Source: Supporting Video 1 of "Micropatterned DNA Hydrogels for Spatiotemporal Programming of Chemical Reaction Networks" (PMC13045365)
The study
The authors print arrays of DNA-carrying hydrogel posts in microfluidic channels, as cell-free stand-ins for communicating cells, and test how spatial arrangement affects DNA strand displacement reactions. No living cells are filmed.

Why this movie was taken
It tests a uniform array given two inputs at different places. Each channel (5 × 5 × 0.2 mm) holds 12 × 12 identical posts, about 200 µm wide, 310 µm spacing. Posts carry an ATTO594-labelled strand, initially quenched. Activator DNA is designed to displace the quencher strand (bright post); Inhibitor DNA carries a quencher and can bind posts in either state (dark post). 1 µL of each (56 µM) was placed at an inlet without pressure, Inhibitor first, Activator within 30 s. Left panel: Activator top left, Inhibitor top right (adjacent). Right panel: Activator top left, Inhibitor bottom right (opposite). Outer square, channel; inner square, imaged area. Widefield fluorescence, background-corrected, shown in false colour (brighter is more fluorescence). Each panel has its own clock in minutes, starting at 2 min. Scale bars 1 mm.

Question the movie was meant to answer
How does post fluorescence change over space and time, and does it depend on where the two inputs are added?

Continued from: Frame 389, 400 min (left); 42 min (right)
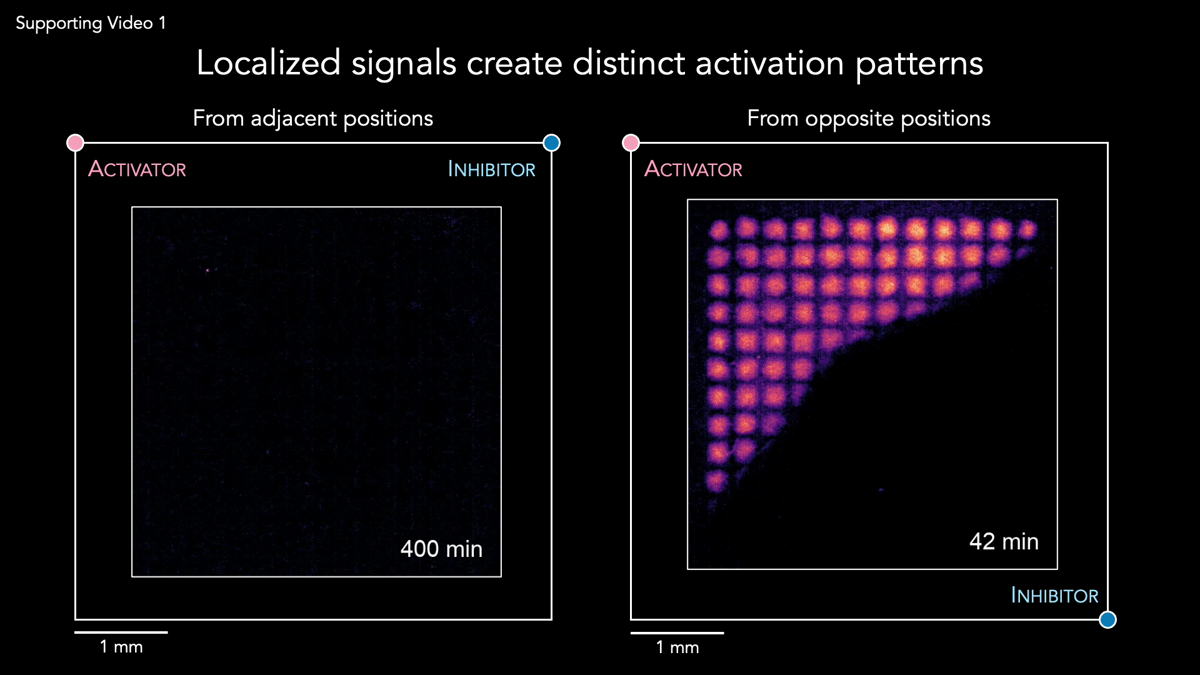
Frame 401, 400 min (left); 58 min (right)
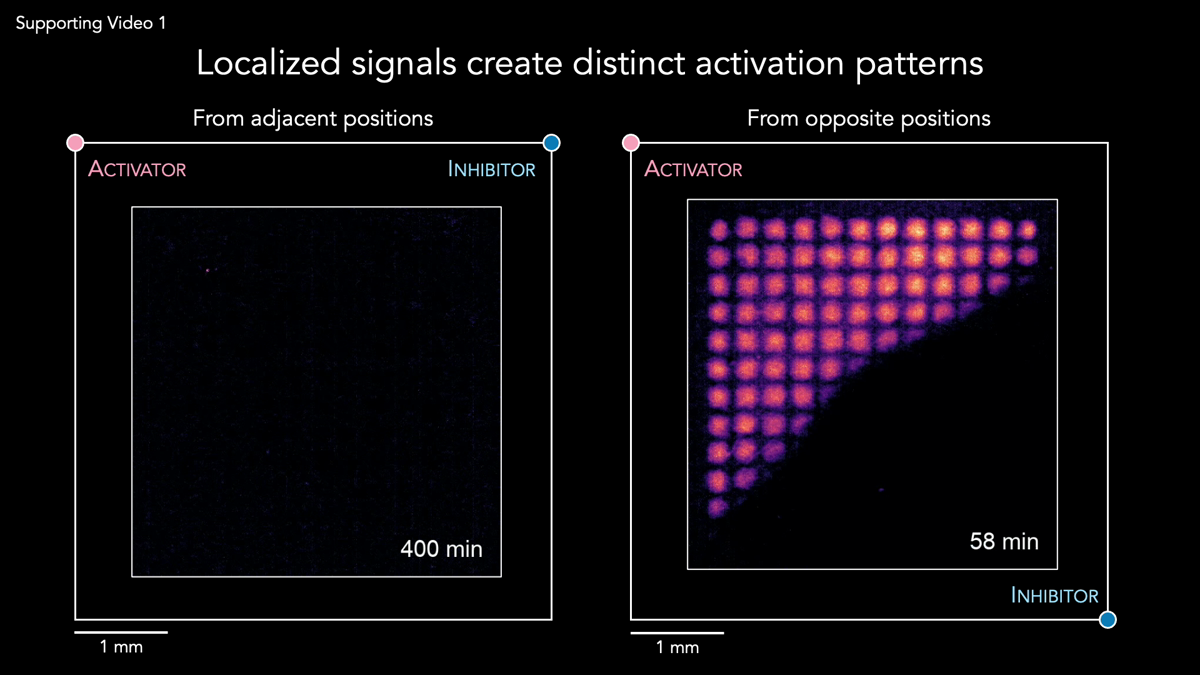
With opposite inputs, Activator keeps converting posts toward the Inhibitor corner, adding about one layer (0.3 mm) in 16 min, a pace similar to or slightly slower than before. Partly lit front posts fill in, and the next begin to glow on their Activator-facing side. The shorter arm's eleventh post goes from a trace to clearly lit, while the last post in the second row fills and the one behind it just starts. The inner angle also moves inward, still slightly indented.

Roughly half the array is now activated, so the front lies near the diagonal equidistant from the two inlets. If both inputs spread similarly, Inhibitor should be reaching this region about now. Yet no lit post fades, and front posts are still brightening, so any Inhibitor there is not yet enough to reverse activation visibly. The dark posts ahead may already hold some Inhibitor; a front that stalls or newly lit posts that stay dim would support that, and neither is evident yet.

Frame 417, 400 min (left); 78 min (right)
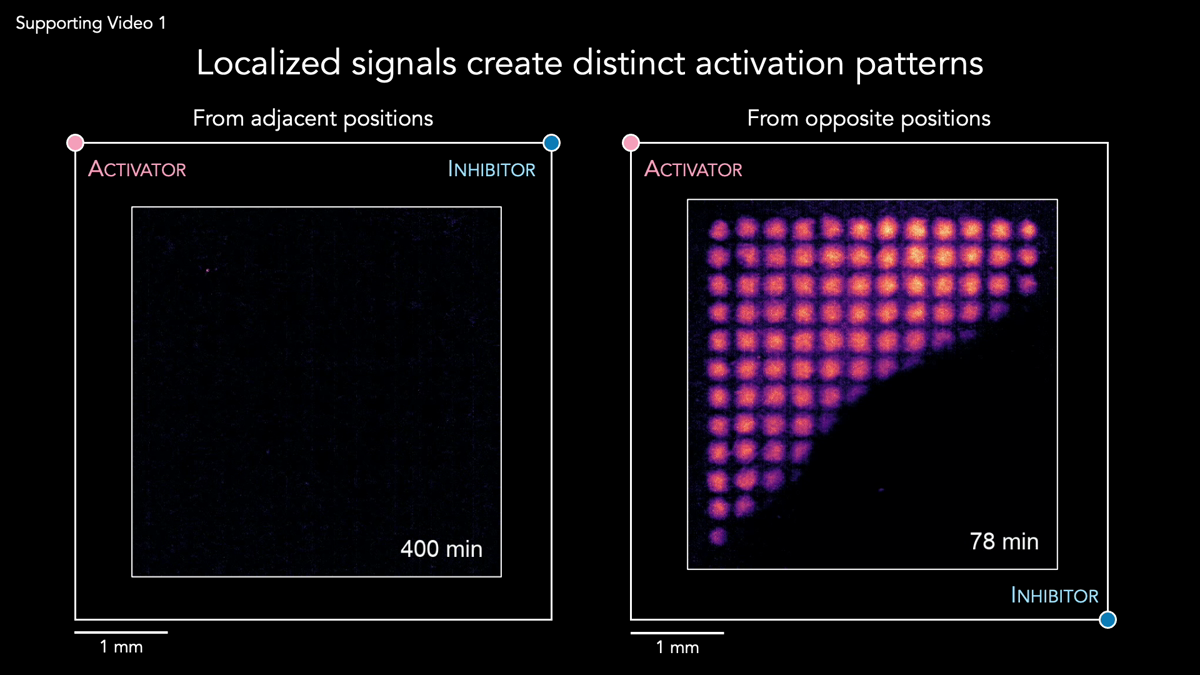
With opposite inputs, Activator still gains ground, but the pace has eased again: about one layer (0.3 mm) in 20 min, against 16 min for the last. Partly lit front posts fill in and those behind them glow on the Activator-facing side. Activator now also converts the last post of the shorter arm, from a trace to dim but lit, and fills the end post of the third row. About 60% of the array is at least partly activated.

On the shorter-arm side, the front sits on the diagonal equidistant from the inlets; on the longer-arm side it is one to two posts past it, probably a remnant of uneven loading. Equally matched inputs should meet here, yet no lit post clearly fades, and posts lit at the front by 58 min keep brightening. The newest posts are dim, but they may simply be unfinished. Inhibitor in the dark posts could be adding to the slowdown, though longer diffusion with capture still suffices.

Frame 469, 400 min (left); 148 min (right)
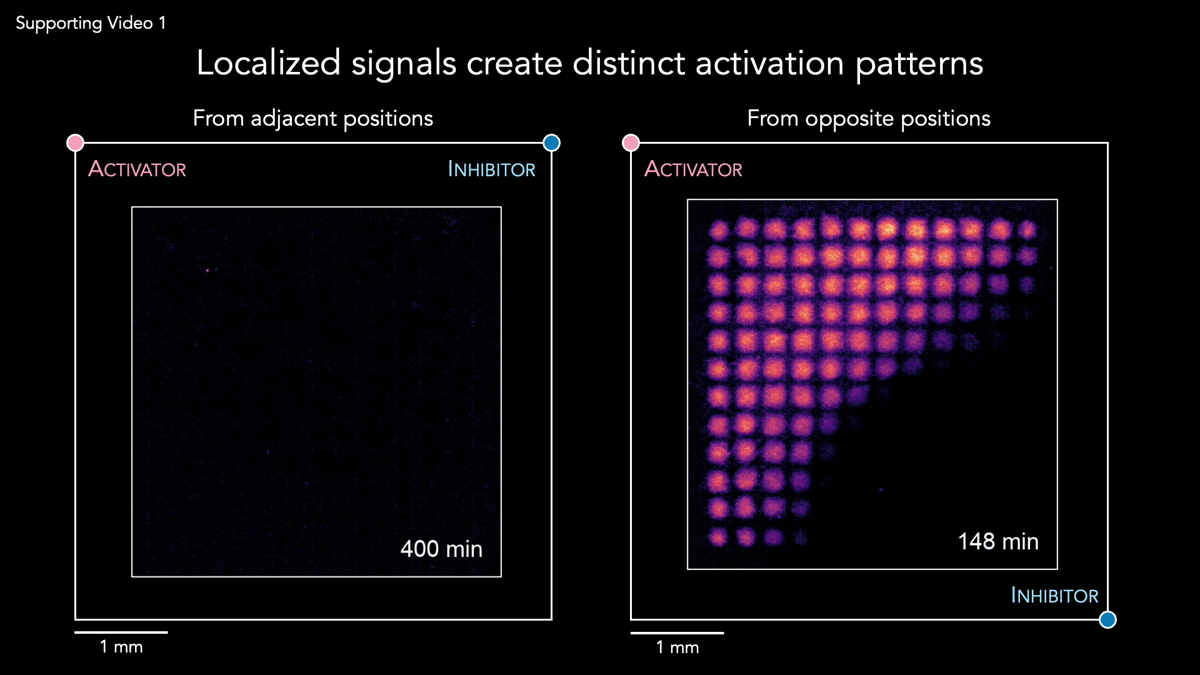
With opposite inputs, Inhibitor now visibly meets Activator, and the activated domain passes its maximum. Up to about 114 min, Activator still adds roughly one layer over most of the front (0.3 mm), but the newest posts stay dim. Silencing begins in the same period at the far end of the longer arm, where the end post of the third row stops brightening near 86 min and is clearly dimmer by 114 min. By 148 min the ends of the first five rows and much of the border on that side have faded. The array's total fluorescence peaks near 105 min and its lit area near 110 to 120 min, at about two thirds of the posts. Older posts farther inside largely hold, so bleaching does not explain the loss.

Activator still wins ground at the end of the shorter arm, where the last row goes from one lit post to four, the fourth faint. In the middle, posts just past the old front stay faint and then fade without filling.

The front has changed from sharply half-lit posts to a gradient of dim whole posts, as expected if Inhibitor lies ahead. Probably many anchored strands already carried Inhibitor when Activator arrived. The dark region now curves around the Inhibitor corner, consistent with Inhibitor spreading outward, although the L-shaped loading also favoured that shape.

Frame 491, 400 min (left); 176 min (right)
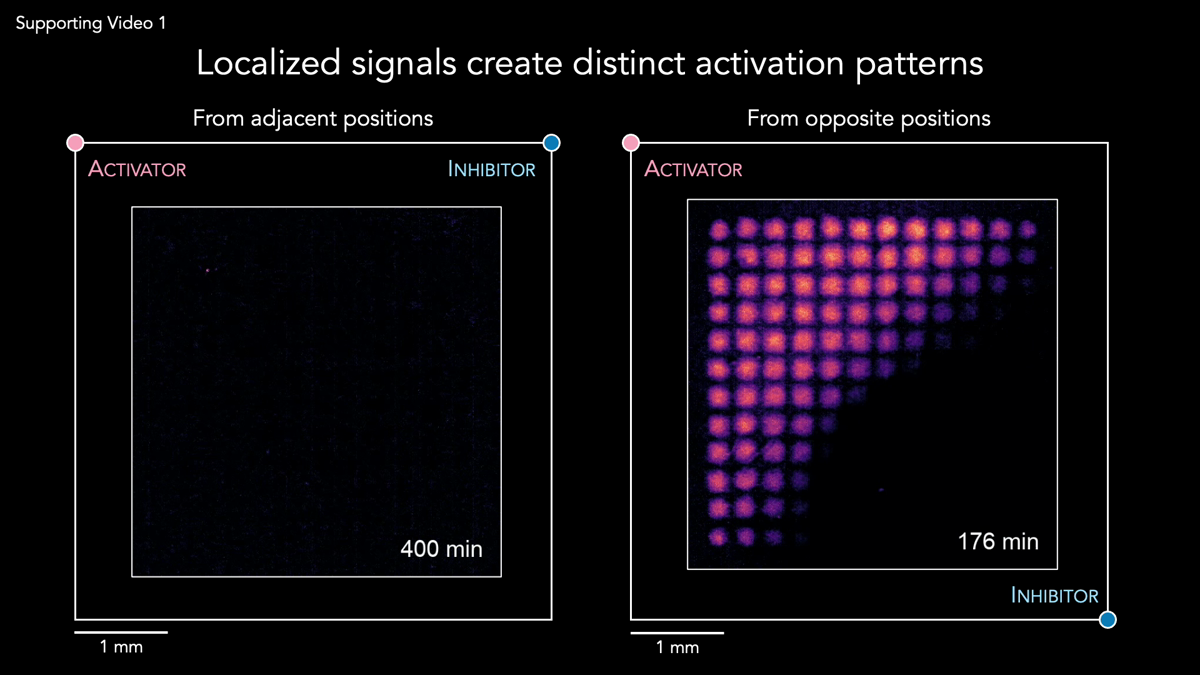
With opposite inputs, Inhibitor now has the upper hand along the whole front, so the loss that began at the far end of the longer arm has spread to the shorter one. Between 148 and 176 min no new post clearly lights, while border posts dim steadily, from the last posts of the third to fifth rows, through the middle, to the fourth column at the end of the shorter arm. That last region was still gaining at 148 min, and its faintest posts are now almost gone. The border retreats by one post or less (up to 0.3 mm).

Interior posts largely hold their fluorescence, so the loss follows exposure to Inhibitor rather than bleaching, which should affect them too. Probably little free Activator still reaches the border, and because Inhibitor binds activated posts too, even converted posts offer no lasting barrier.

Placement changes the geometry of silencing. The adjacent-input domain was pushed away from its source, whereas this one stays attached to the Activator corner and erodes from its far side.

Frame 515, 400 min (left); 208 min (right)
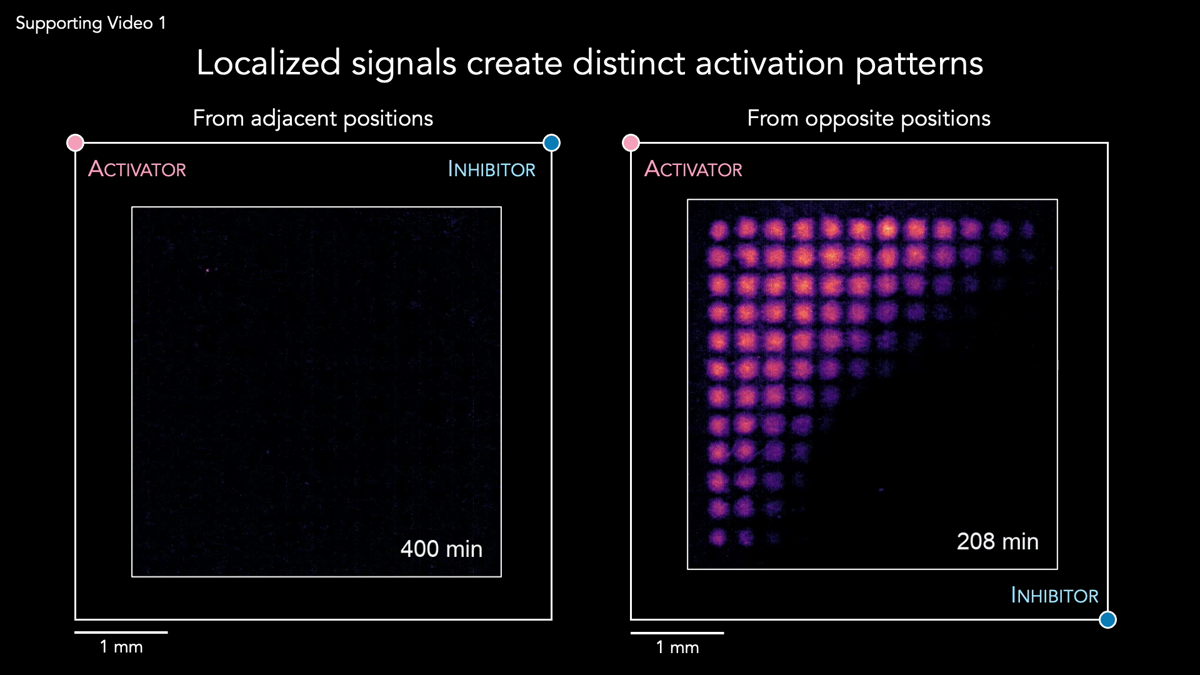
With opposite inputs, Inhibitor keeps eroding the activated domain from its far side, and the loss now reaches posts a few layers behind the border. Between 176 and 208 min no dark post lights. The fourth post of the last row disappears and the third becomes faint, while the ends of the third to fifth rows sink toward background. The border retreats by about one post or less (up to 0.3 mm), steadily and without a sudden collapse.

Posts two or three places inside the border also dim, whereas those nearer the Activator corner hold the level they reached by about 28 min, so bleaching fits poorly. Posts lose fluorescence gradually over several layers, unlike the narrow front Activator made while advancing. Inhibitor probably binds activated strands slowly enough, relative to its diffusion, to pass partly silenced posts, though a dilute supply could also produce this gradient.

About half the array remains at least partly activated, whereas at about the same clock time the adjacent-input array kept only about a seventh of its posts lit, at less than half their earlier peak fluorescence. Separating the inputs thus leaves far more posts active at this stage, as well as changing where they are.

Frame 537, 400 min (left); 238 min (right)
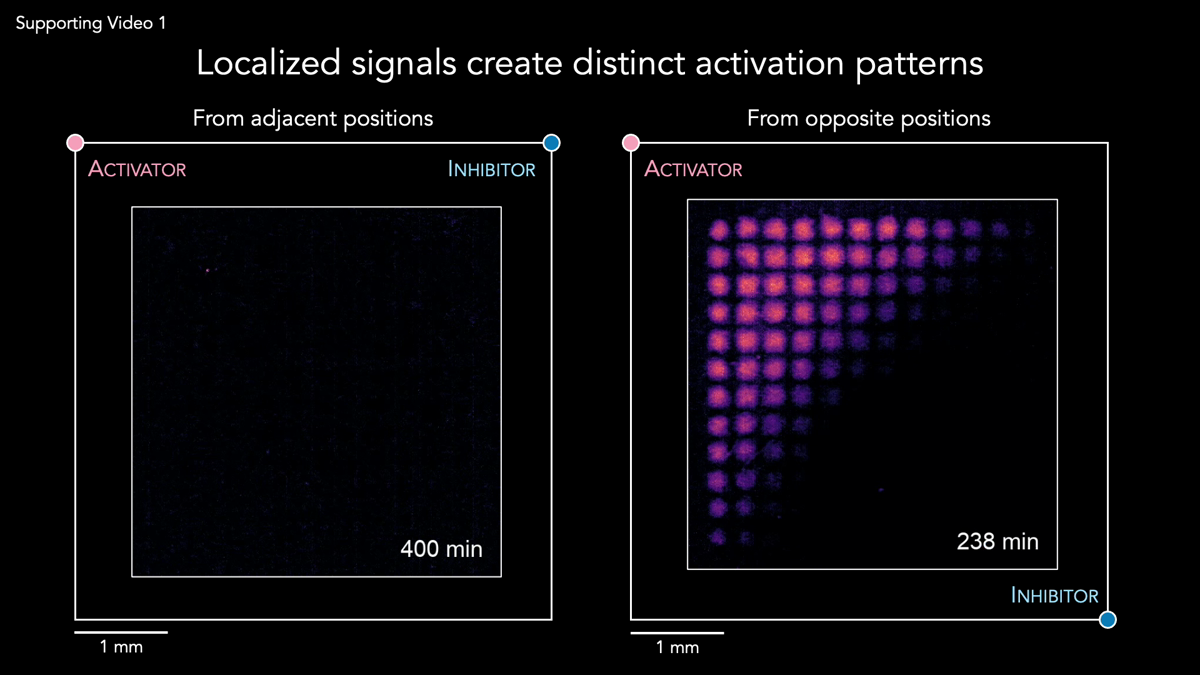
With opposite inputs, Inhibitor keeps silencing activated posts from their exposed side, with no sign of Activator recovering ground. Between 208 and 238 min the border retreats by about one post or slightly less (0.2 to 0.3 mm, measured across it). Loss is clearest at the end of the shorter arm, where the last row's third post vanishes, its second turns faint and even its edge post dims. The outer posts of the longer arm and the middle of the border also weaken. Nothing relights, again consistent with stable Inhibitor binding.

The longer arm's early advantage has gone: lit posts now reach similarly far along both edges, arranged roughly symmetrically about the line joining the inlets. Distance from Inhibitor probably now shapes the border more than uneven Activator loading does.

The slow retreat suggests that Inhibitor is being captured by many activated strands, or is thinning as it spreads. Posts near the Activator corner dim by only a few percent. They had held steady for the previous three hours, so the first Inhibitor arriving there is likelier than bleaching, though so small a loss settles little.

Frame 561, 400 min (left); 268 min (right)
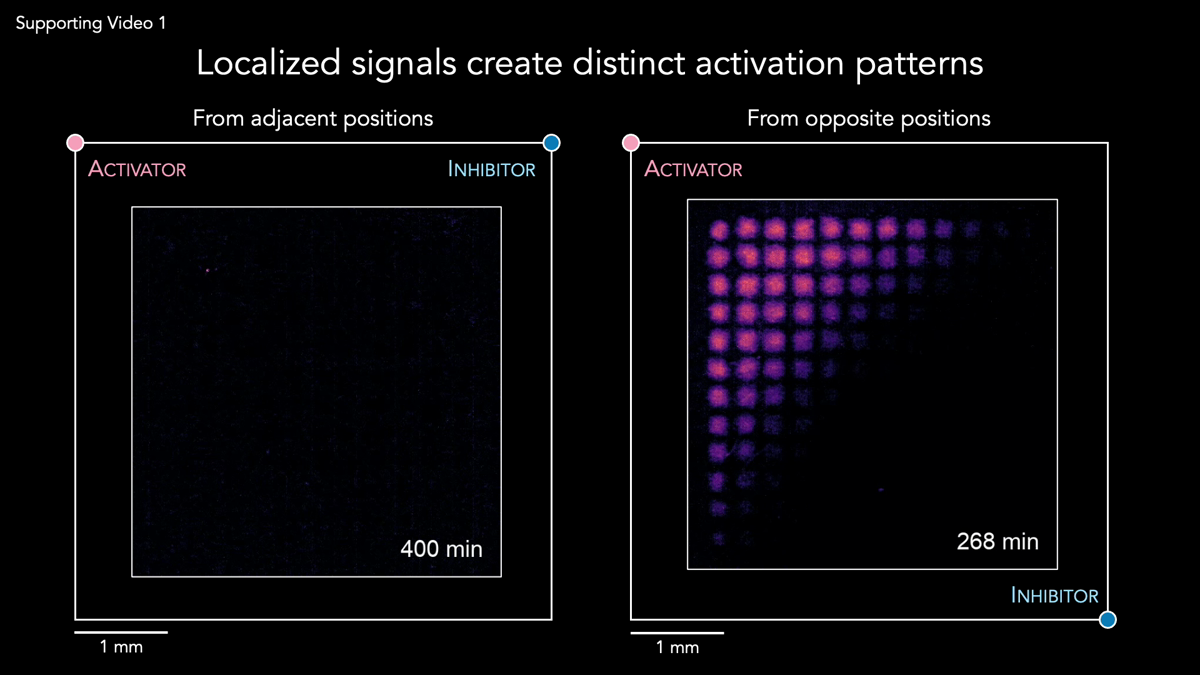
With opposite inputs, Inhibitor keeps eroding the activated domain at much the same slow pace, and its effect now seems to reach deeper toward the Activator corner. Between 238 and 268 min the border retreats by about one post or less (up to 0.3 mm). The last row's second post is almost lost and its edge post turns faint, the outermost posts of the longer arm sink to background, and the middle of the border loses its faint outer posts. No dark post relights.

Bright posts several layers inside the border also weaken, so the brightest group contracts toward the Activator corner, while the corner post itself changes little. This graded loss fits Inhibitor diffusing through partly silenced posts and binding their activated strands as it goes. Bleaching is a poor explanation even for the mild interior dimming, because the same posts showed almost none over the first three and a half hours. The steady pace suggests Inhibitor is still arriving, though posts may capture much of it along the way.

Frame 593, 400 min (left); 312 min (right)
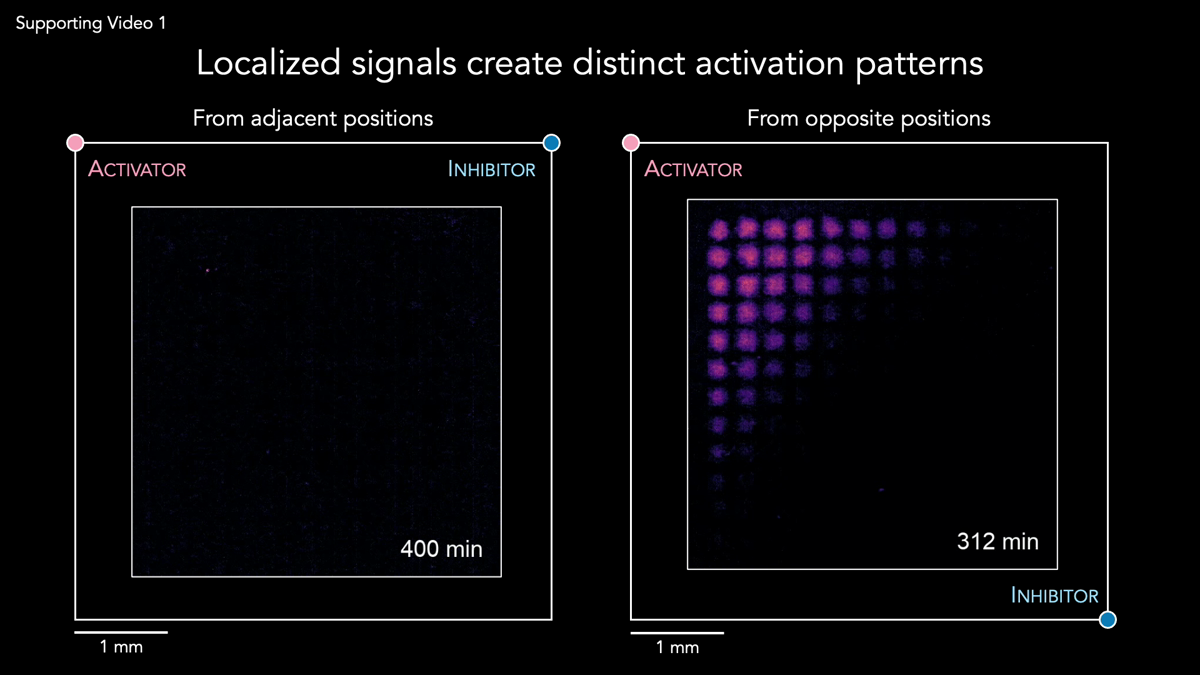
With opposite inputs, Inhibitor keeps silencing the activated domain from its far side, and Activator shows no sign of resupplying it. Between 268 and 312 min the border retreats by roughly one post (0.3 mm, measured across it), which removes about two posts along each edge, as slowly as before. The shorter arm loses its last row and keeps only a trace in the eleventh, the longer arm loses its outermost faint posts, and posts midway along the border sink toward background. No post relights.

The border now runs nearly straight across the array, at right angles to the line joining the inlets. The channel walls may contribute by confining Inhibitor as it spreads, together with the fading of the original L-shaped loading. Bright posts inside it dim too, and even those nearest the Activator corner, which lose least, are now about a fifth below their plateau. That plateau held for about three hours without measurable loss, so the dimming points to Inhibitor reaching the core rather than to bleaching.

About a third of the array remains at least faintly activated, whereas the adjacent-input array had only a few faint posts by 292 min. Distance between inputs thus delays silencing but has not prevented it.

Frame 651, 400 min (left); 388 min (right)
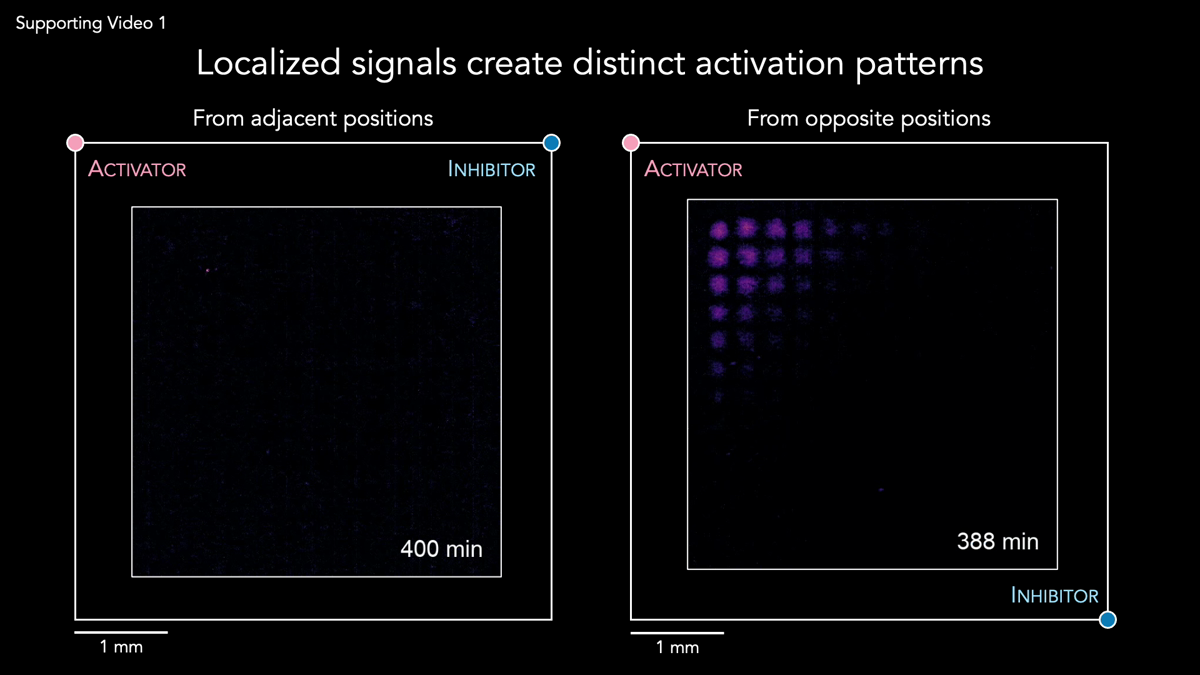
With opposite inputs, Inhibitor's effect now reaches the whole activated domain, including its core near the Activator corner. Between 312 and 388 min the domain loses about three posts along each edge (0.9 to 1 mm), at a roughly steady pace. The longer arm keeps only traces beyond its seventh post, the shorter arm ends in a faint seventh, and nothing relights. About a fifth of the array remains at least faintly activated.

Core posts that had lost only about a fifth now fall to roughly half their plateau, while those beside the corner stay brightest. Inhibitor probably reaches them after passing partly silenced posts. Bleaching cannot easily account for this, because the same posts had held steady for hours before and because loss is still greatest toward Inhibitor.

Both layouts now follow one rule: the last posts to survive lie farthest from Inhibitor. With adjacent inputs these were among the last recruited, whereas here they were activated first, so distance from Inhibitor predicts survival better than time of activation. Here some posts still glow at 388 min, after the adjacent array has gone dark.

